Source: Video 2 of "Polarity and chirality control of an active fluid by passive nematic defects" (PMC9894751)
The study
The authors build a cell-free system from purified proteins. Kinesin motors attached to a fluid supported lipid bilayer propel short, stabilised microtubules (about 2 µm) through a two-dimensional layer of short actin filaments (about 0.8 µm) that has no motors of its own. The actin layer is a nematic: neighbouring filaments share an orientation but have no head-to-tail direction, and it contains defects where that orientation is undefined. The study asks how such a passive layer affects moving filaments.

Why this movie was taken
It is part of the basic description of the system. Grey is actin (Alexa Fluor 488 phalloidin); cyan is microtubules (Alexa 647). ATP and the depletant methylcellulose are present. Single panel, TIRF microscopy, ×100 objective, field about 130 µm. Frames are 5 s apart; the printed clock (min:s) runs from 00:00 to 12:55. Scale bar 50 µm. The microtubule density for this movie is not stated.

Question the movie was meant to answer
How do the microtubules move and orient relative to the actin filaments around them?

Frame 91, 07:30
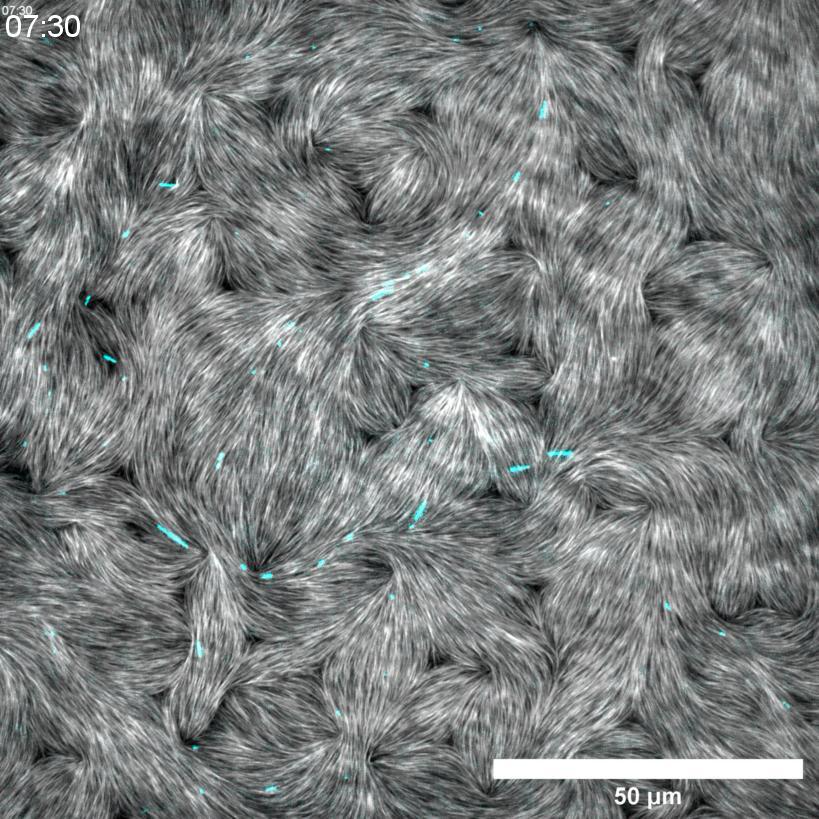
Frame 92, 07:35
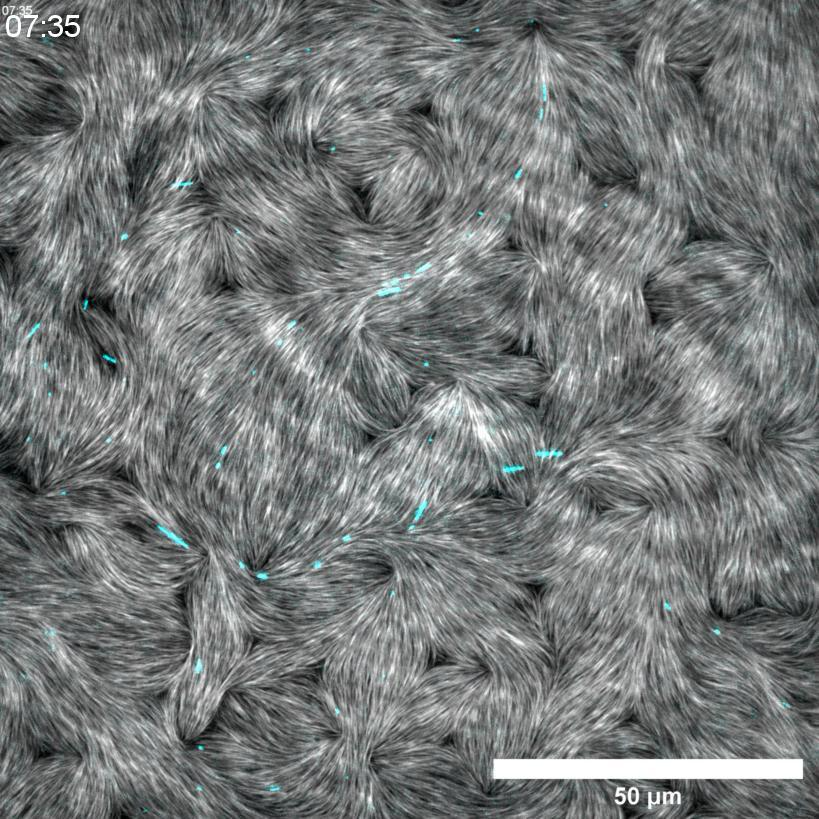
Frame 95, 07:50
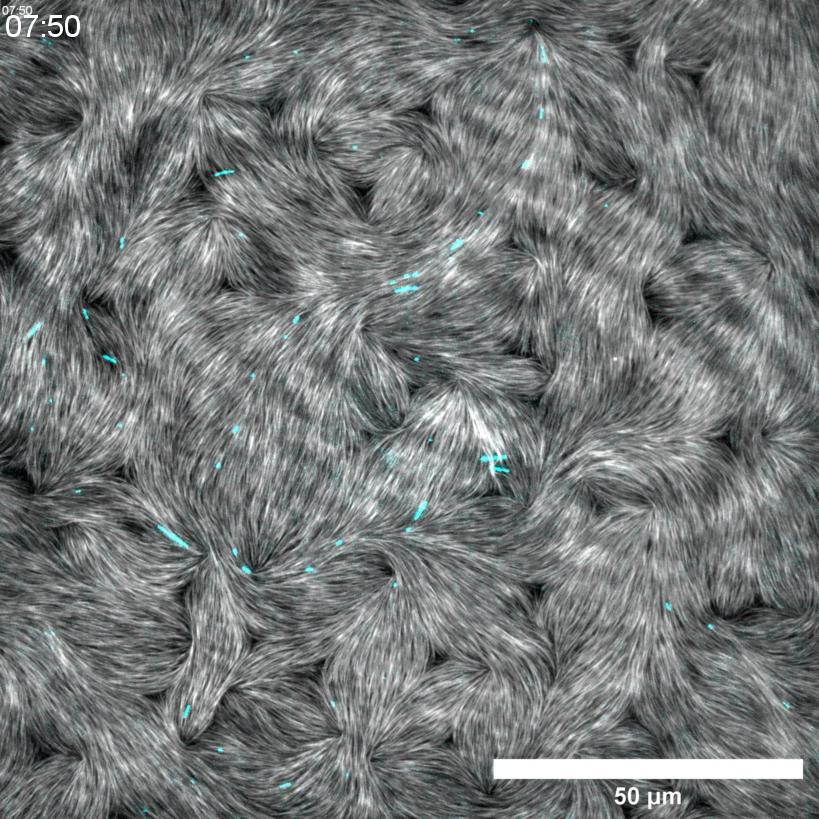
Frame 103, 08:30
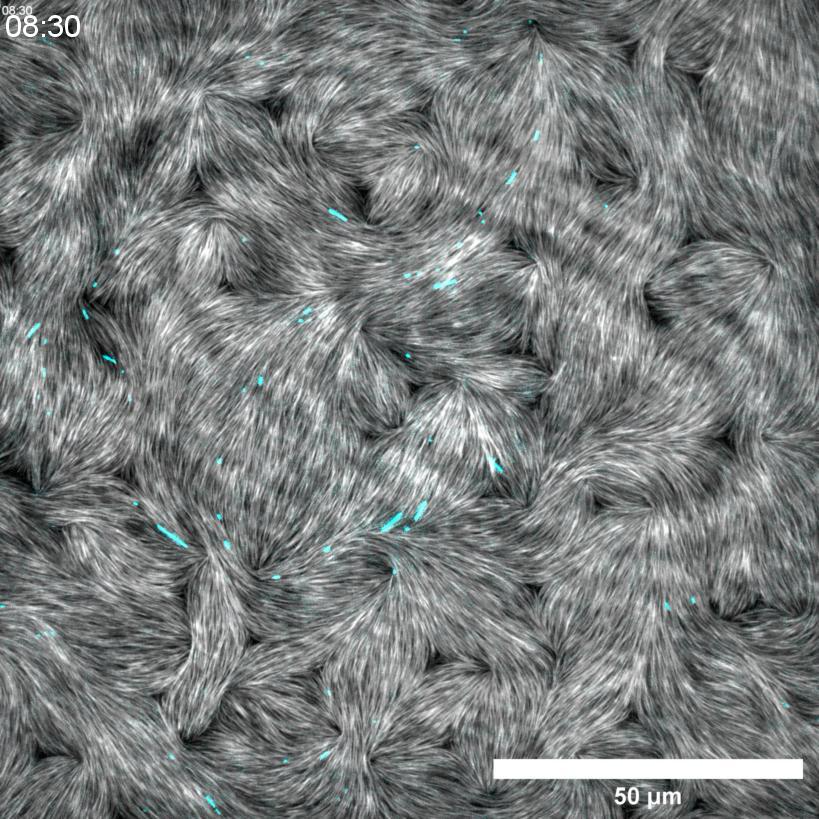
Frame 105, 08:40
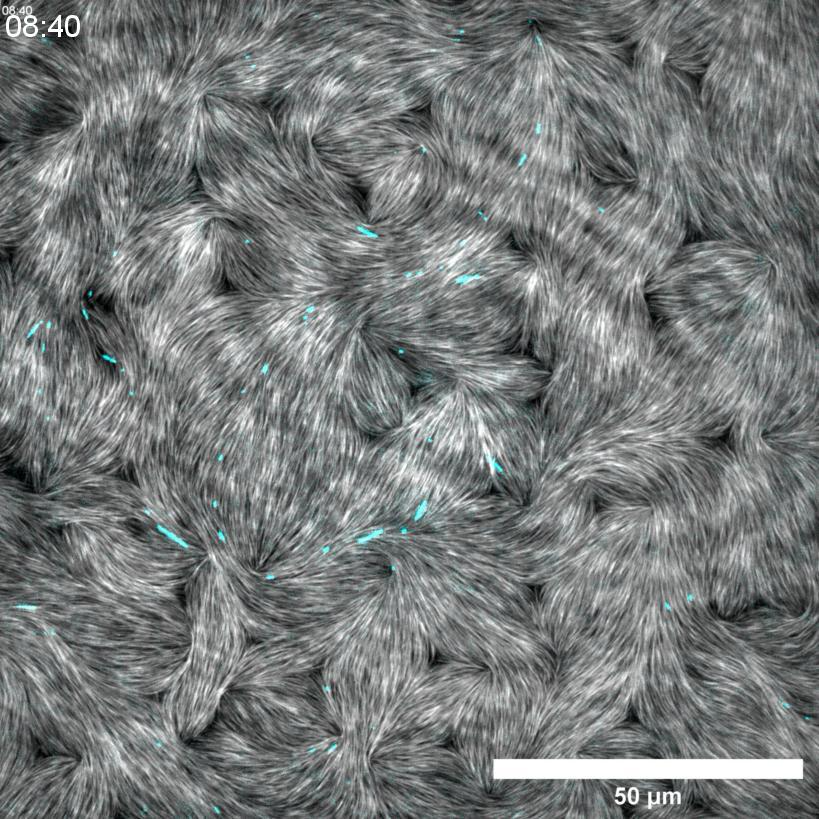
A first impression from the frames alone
A narrow actin streak forms and lasts more than five minutes beside stalled microtubules. Seen: the fan's right flank brightens by about 07:20. Two microtubules meet it transversely from about 07:40, and one rotates onto its axis and stays there to about 09:25. The flank then appears as a sharper, thin bright line that is still visible at 12:55, after that microtubule has left. Inference: this could be local actin compaction or bundling, started by splay toward the defect and sharpened by sideways pushing, leaving a lasting mark in an otherwise passive layer. The brightening began before contact, so microtubules probably did not start it.

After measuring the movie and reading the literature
A blocked microtubule leaves a lasting actin streak
In one event out of ten that could be followed, a motor-driven microtubule moving sideways into a sheet of short actin filaments was met within 10 seconds by a thin dense actin line that was still there more than three minutes after it left, whereas the paper describes such deformations as gradually recovering.

The cause rests on timing in one event. Controls without ATP, repeats at similar sites and photobleaching of the line are not available in these files, so the mechanism is untested.

The streak is real. It lies in the actin fan right of centre, just above a dark three-armed (-1/2) defect, where filaments from two flanks meet. A broad band higher in the fan and a faint ridge at the site brightened before any microtubule arrived. The sharp line did not. A microtubule about 3 µm long came in from the right, mostly 66-83° to the actin, at about 0.17 µm/s. As its tip reached the seam the line appeared directly in front of it: ridge score 0.25 at frame 93, 0.44 at 94, 0.50 at 95, with dark actin behind. The microtubule stalled for about a minute, turned partly, broke through and left at frame 116.

No microtubule signal entered the site for the remaining 195 s, yet the line stayed. Contrast was 0.21 before, 0.56 just after release and 0.47 at the end; local order rose from 0.63 to 0.87. About half of the excess brightness in one band was lost, so the mark fades slowly and may not be permanent. It is the strongest lasting new line in the field, 0.265 against 0.195 or less.

It is also the exception. Of ten sideways passages that could be followed, only this one left a streak that I could identify as lasting. In a random-box test it sits at the 98th percentile; one other passage reached 95 and a stalled-microtubule site 98, but by eye neither kept a pushed line. At two sites a microtubule pushed up a bright front that relaxed afterwards. Videos 1 and 6 show no comparable line with a full baseline, though Video 1 reaches 0.24 with a short one.

I conclude that the microtubule probably triggered the sharp line by sweeping actin sideways (0.85). Why it lasted is inference: two converging flanks may press it together, or the depletant may hold it. Stacking of filaments nearer the surface is not excluded.

The paper, which I opened, reports transient deformation with gradual recovery, near-complete within 60 s at a +1/2 defect. Its own example of a microtubule in a -1/2 core shows no lasting line that I can see. What remains new is one slowly relaxing imprint: a new case of known deformation.

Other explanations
1. Spontaneous sharpening of a pre-existing splay ridge, microtubule coincidental (about 0.11). For: the precursor rises before contact; only 1 of 10 passages leaves a streak. Against: a 5-10 s step exactly at the tip; no other line persists as strongly (0.265 versus 0.195 or less). Microtubule-free Video 1 gives 0.155 with a full baseline, but 0.24 and 0.19 with shorter ones, and is still assembling, so it is a weak control; Video 6 gives 0.16 or less with a full baseline, 0.234 with the shortest.
2. Illumination band (about 0.02 for the line; possible for part of the earlier brightening). Against: 0.5-0.7 µm wide, follows the actin, fixed for 5 min, survives local normalisation.
3. Bleed-through or a leftover microtubule (about 0.01). Against: no cyan there after frame 116.
4. Filaments stacked or pressed nearer the TIRF surface, not denser in plane (about 0.2, overlaps with the best explanation). For: TIRF brightness depends on height; mass balance incomplete. Against: dark wake and higher order fit sideways transport. Not excluded.
5. Ordinary transient deformation, only slow. For: contrast does decay, about 450 s fitted, and the movie ends before it could finish. Against: B and D relaxed far sooner; most of the contrast remains at 195 s. It may differ from the paper's recovery in rate, not in kind.

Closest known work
PMC9894751 (source; opened): nearest. Same system; reports that microtubules deform the actin layer and that it recovers. What is left as new is one event in which a dense, better ordered line outlived the microtubule by at least 195 s.
Abstracts only, not opened: PMC2443286, methylcellulose bundles F-actin, no moving object; PMC3545444, myosin filaments compact membrane-bound actin, motors acting directly on it; PMC9214524, droplets leave chemical trails, not structural; PMC10416814, kinesin and myosin restructure actin-microtubule composites in bulk.
Eight searches of open-access titles and abstracts found no report of a single gliding filament leaving a lasting line in a passive nematic.

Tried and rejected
Single-pixel step map: persistence 0.360 here, 0.343 elsewhere, so it did not separate the streak; an elongated line filter did.
Random-box test: of ten sideways passages, 'after' percentiles were 60, 67, 12, 90, 77, 29, 98 (the streak), 23, 24, 95. The 95 site (frames 135-137) and the 90 site (38-42) show no distinct new line by eye. Site D, a stalled microtubule, also scores 98, but the arc it pushed is gone by frame 30; a neighbouring diagonal actin ridge remains in its box.
Mass balance: confounded by bands. Gaussian fits in rows 446-454 hit bounds before frame 117 and were not used. First control run on Video 1 returned nothing (too few blocks); rerun in a check.
First reader's idea that the microtubule stayed on the streak axis: it turned but punched through.

